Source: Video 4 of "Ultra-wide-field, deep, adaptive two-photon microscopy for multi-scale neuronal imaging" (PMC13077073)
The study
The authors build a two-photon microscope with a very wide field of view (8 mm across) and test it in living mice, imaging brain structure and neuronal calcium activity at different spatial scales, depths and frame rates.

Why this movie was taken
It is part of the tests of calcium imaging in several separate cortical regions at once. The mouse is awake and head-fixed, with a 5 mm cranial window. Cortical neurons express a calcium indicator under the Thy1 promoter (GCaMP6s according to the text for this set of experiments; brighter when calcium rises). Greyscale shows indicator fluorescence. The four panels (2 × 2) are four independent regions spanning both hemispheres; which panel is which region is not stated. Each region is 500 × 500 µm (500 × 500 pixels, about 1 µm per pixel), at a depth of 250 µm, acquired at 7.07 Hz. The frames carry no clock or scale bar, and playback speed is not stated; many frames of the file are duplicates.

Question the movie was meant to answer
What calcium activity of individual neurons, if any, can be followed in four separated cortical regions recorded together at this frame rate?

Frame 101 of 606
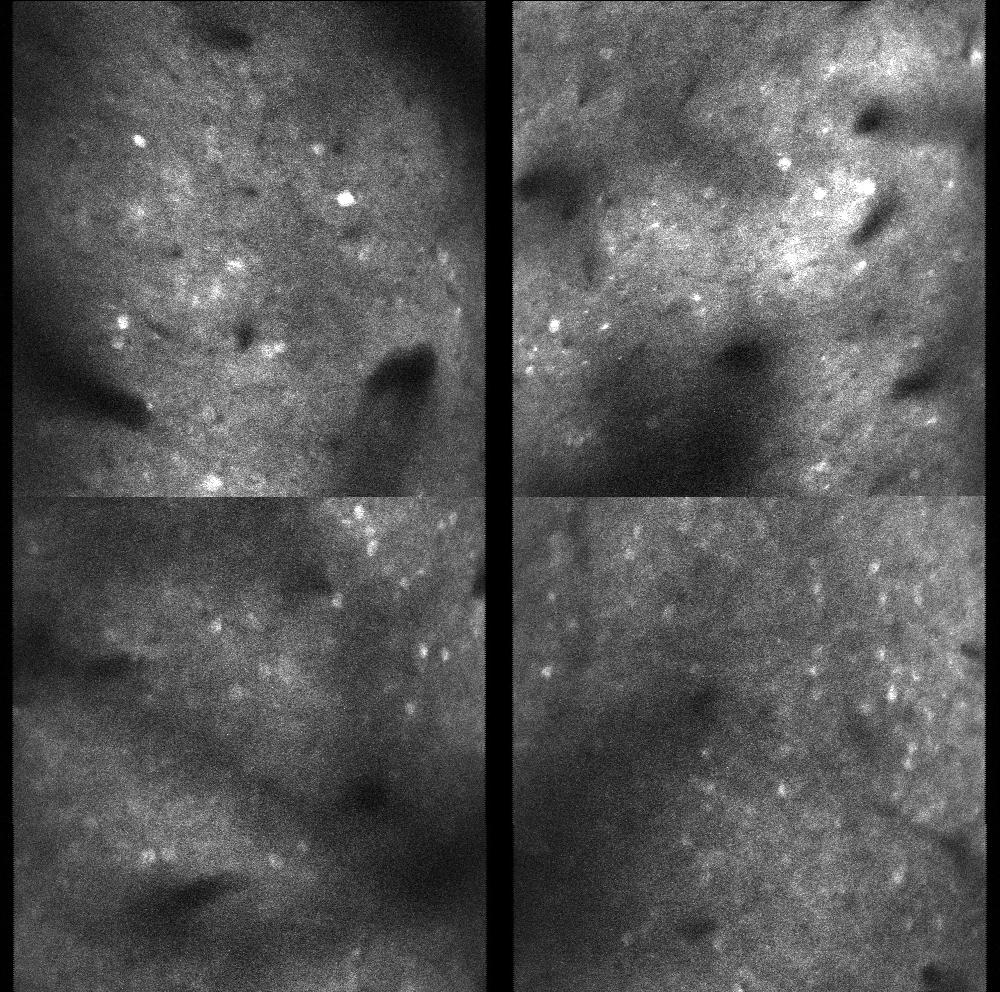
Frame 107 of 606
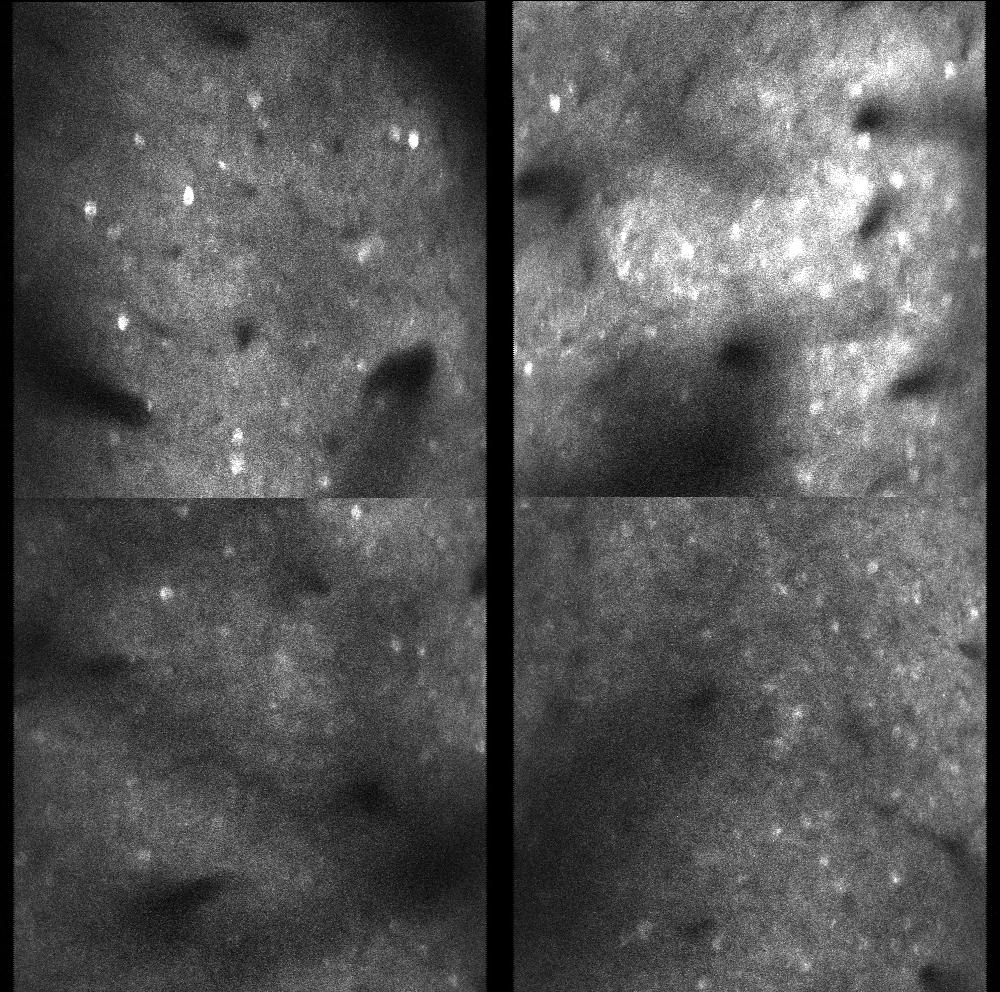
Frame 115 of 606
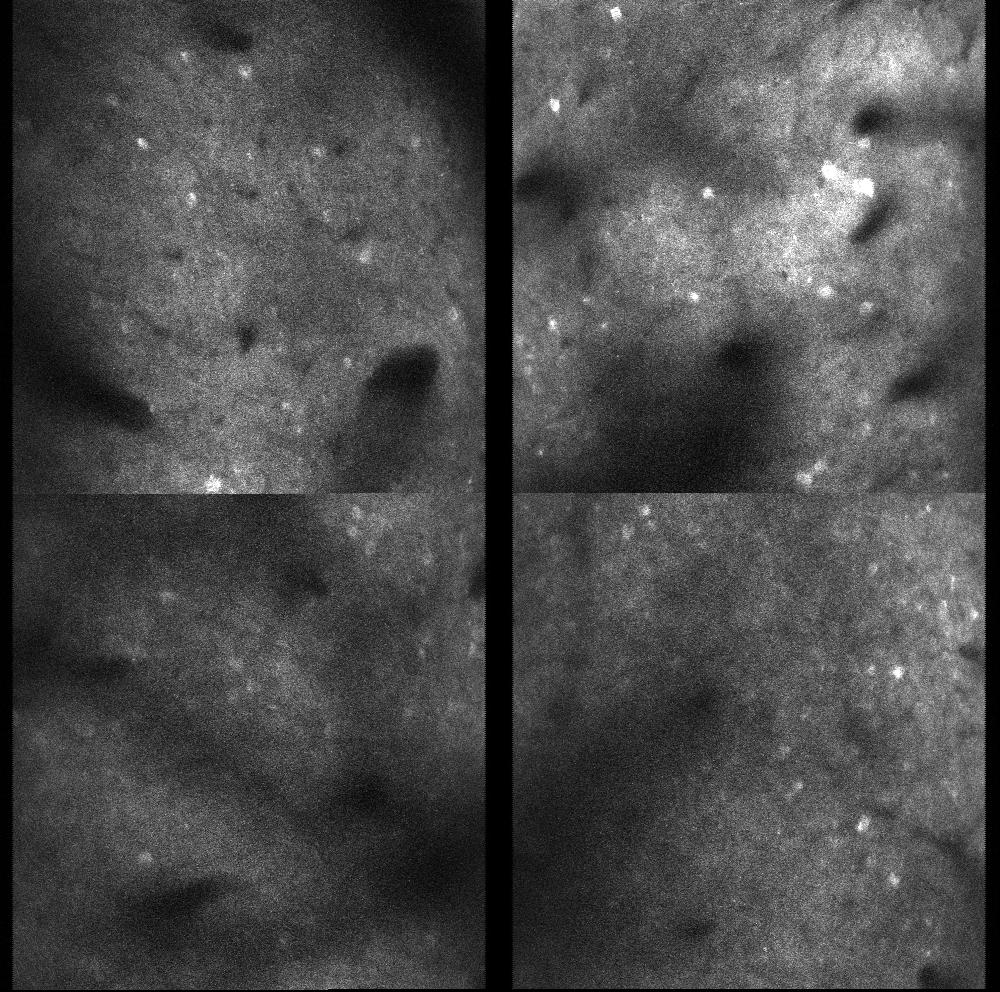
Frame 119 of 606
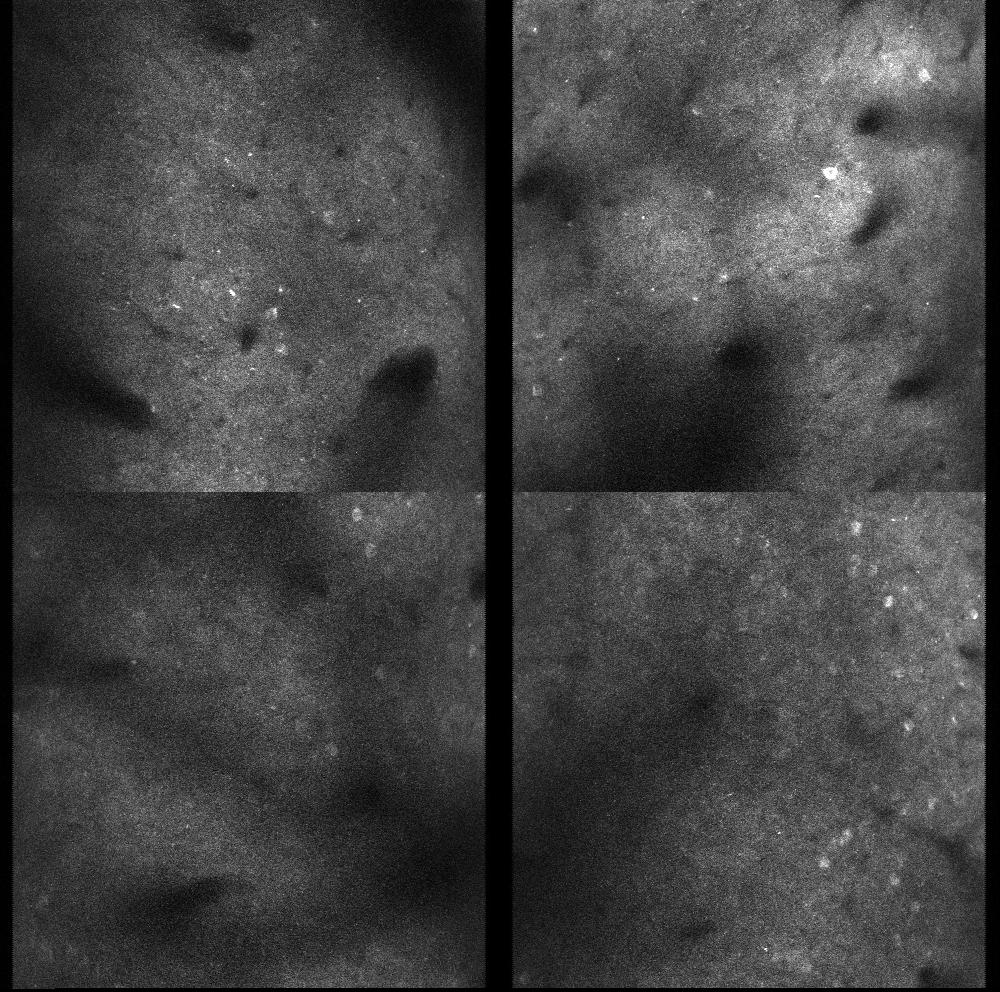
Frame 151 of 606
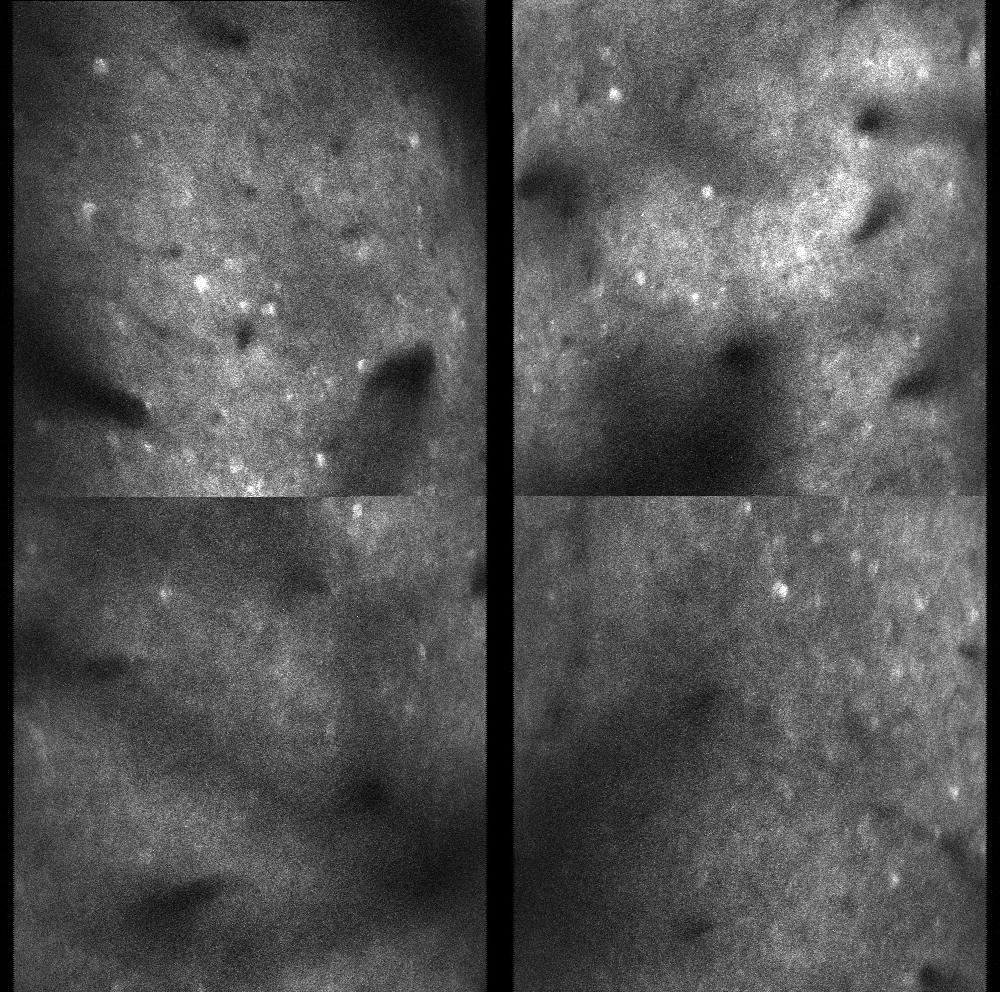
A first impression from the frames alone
The same small set of upper-right neurons lights again in separate broad episodes. The notes describe each episode's active cells separately. Compared across episodes, many fall at the same place relative to the vessels. The upper-left soma is bright in 104-115, 155-190, 273 and 391-405, so in all four episodes, and is not seen at that brightness in the quiet frames shown (for example 1-87, 208-242, 311-380, 415-605). The lower-edge group appears in 101-115, 155-190, 273 and 391-397. The soma touching the vessel lights in episodes 1-3 (101-115, 155, 190-191, 253-259). The somata above and beside the vessel light in 107 and 155-173, and the upper one again in 391-397. This suggests a recurring ensemble tied to the broad state, not a fresh draw of cells each time. The main rival is optical: if each movement brings the same displaced plane into view, it would reveal the same cells. Some of these cells are still bright in 190, 273 and 405, when fine puncta have largely returned, which favours real recruitment for those cells. Matching was by eye on sampled frames.

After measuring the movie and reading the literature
Same cortical neurons light up in repeated episodes
In an awake mouse, some of the same cortical neurons switch on again in each of four brief episodes when the brain shifts and the whole field brightens, and the paper's own traces already show such repeat firing.

Two tests this claim needs cannot be run: there is no z-stack to say which cells lie above or below the plane, and no behaviour record. What follows is limited by that, and by one mouse.

Four times in the movie the brain shifts, the match to the resting image falls and all four cortical regions brighten together. In the upper-right region, 14 of 199 active sites light in all four episodes, where shuffled identities give 4.7 and never more than 12. Fifty light in three or more, a modest excess over 35.5. Detecting cells separately in each episode gives overlaps many times those of displaced positions. The named cells behave largely as described. But the upper-left soma is dark through most of the third episode, the lower-edge group is one strong soma, and the vessel-touching soma skips the fourth. Upper-left recurs too (12 of 155); lower-right is weaker and lower-left largely at chance.

The serious rival is optical: each movement might bring the same hidden cells into view. Using only episode frames where texture away from cells is close to rest, sites in three or more episodes number 7 against 2.8 expected in upper-right, 9 against 2.5 in lower-right, 5 against 1.3 in upper-left, but 1 against 0.8 in lower-left; a stricter gate leaves too few frames. Cells also switch on and off independently within an episode, and the active count falls from 22 to 2 at an unchanged plane index. Twenty-two of fifty recurring cells also flash alone at rest, against 18 of 117 less regular ones.

Against this, recurring-cell brightness does follow plane mismatch (r=-0.70), 28 of 50 recurring cells have no strong event at rest, and the upper-left soma is among them. Movement probably adds some cells.

Supplementary Video 5, the same fields, was a further test: 86% of the 14 core sites were active in at least two of three new episodes, against about 5% for displaced positions. Video 6 was uninformative.

The paper already plots this. Fig. 4f shows five Region 2 neurons, the same panel, firing together in repeated events at both frame rates, and the spacing of its first four events matches the movie. The text uses the traces for signal-to-noise and does not discuss membership. Running-driven subsets and stable ensembles are known.

So recurrence is real, and recruitment is the better reading for much of it. That it is locomotion, or a wired ensemble, is untested. It is ordinary state-locked activity.

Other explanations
1. Purely optical: the same displaced plane is exposed each time (about 7% as the whole cause; about 35% that it adds some cells). For: every episode brings displacement, axial resolution is about 11 um, r=-0.70 with plane match, 28 of 50 recurrers lack a strong quiet event, and lower-left shows no plane-matched excess. Against: plane-matched overlap in three of four panels, independent on/off switching, switch-off at an unchanged plane index, solo quiet events in 22 of 50.

2. Neuropil brightening or noise mistaken for cells (about 5%). For: upper-right mean rises up to 38%, and inverted detection gives 30 peaks against 199, so some weak sites may be spurious. Against: local background subtraction and z of 20-35 in soma-sized spots.

3. Recurrence simply reflects cells of high gain or high rate in the active state, with no assembly structure (not separable from the best reading with four episodes). Time-shifted traces give at most 3 sites with 3 or more episodes against 50, so it is not activity at random times; but this null does not test wiring.

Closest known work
NEAREST: PMC13077073, the source paper (opened). Fig. 4f plots recurrent joint firing of Region 2 cells from the same recording. Left as new here: only counts against chance and a plane control.

PMC8376248 (opened, passages): about 68% of neurons in stable ensembles of awake mouse V1 are preserved over weeks, and median change in single-cell locomotion correlation is near zero. Same principle; different area, with ensemble detection and a treadmill.

PMC7438634 (opened, passages): retrosplenial neurons are more locomotion-modulated than V1 neurons, with facilitated and suppressed cells. Relevant if the near-midline sites in Fig. 4e are retrosplenial (inference).

PMC6565743 (opened, passages): 'Run cells' in barrel cortex, most active when running. Same kind, with behaviour measured.

PMC7318612 (opened, passages): z-shifts of several microns in running mice alter synaptic signals strongly, larger structures less. It supports taking the optical rival seriously but as smaller for somata.

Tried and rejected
- Duplicate frames as false persistence: none among kept frames.
- First plane-matched gate by whole-image correlation was inconclusive (upper-right 5 sites in 2 or more episodes vs 1.4, max 6; lower-left 5 vs 5.1). Replaced by an index masked around cells.
- Frames 190, 273 and 405 as proof of a restored plane: match is still slightly low (0.53-0.55 vs about 0.61 at rest), so alone they settle nothing.
- Upper-right being special: rejected.
- Video 6 as a displacement control: too few detected sites.

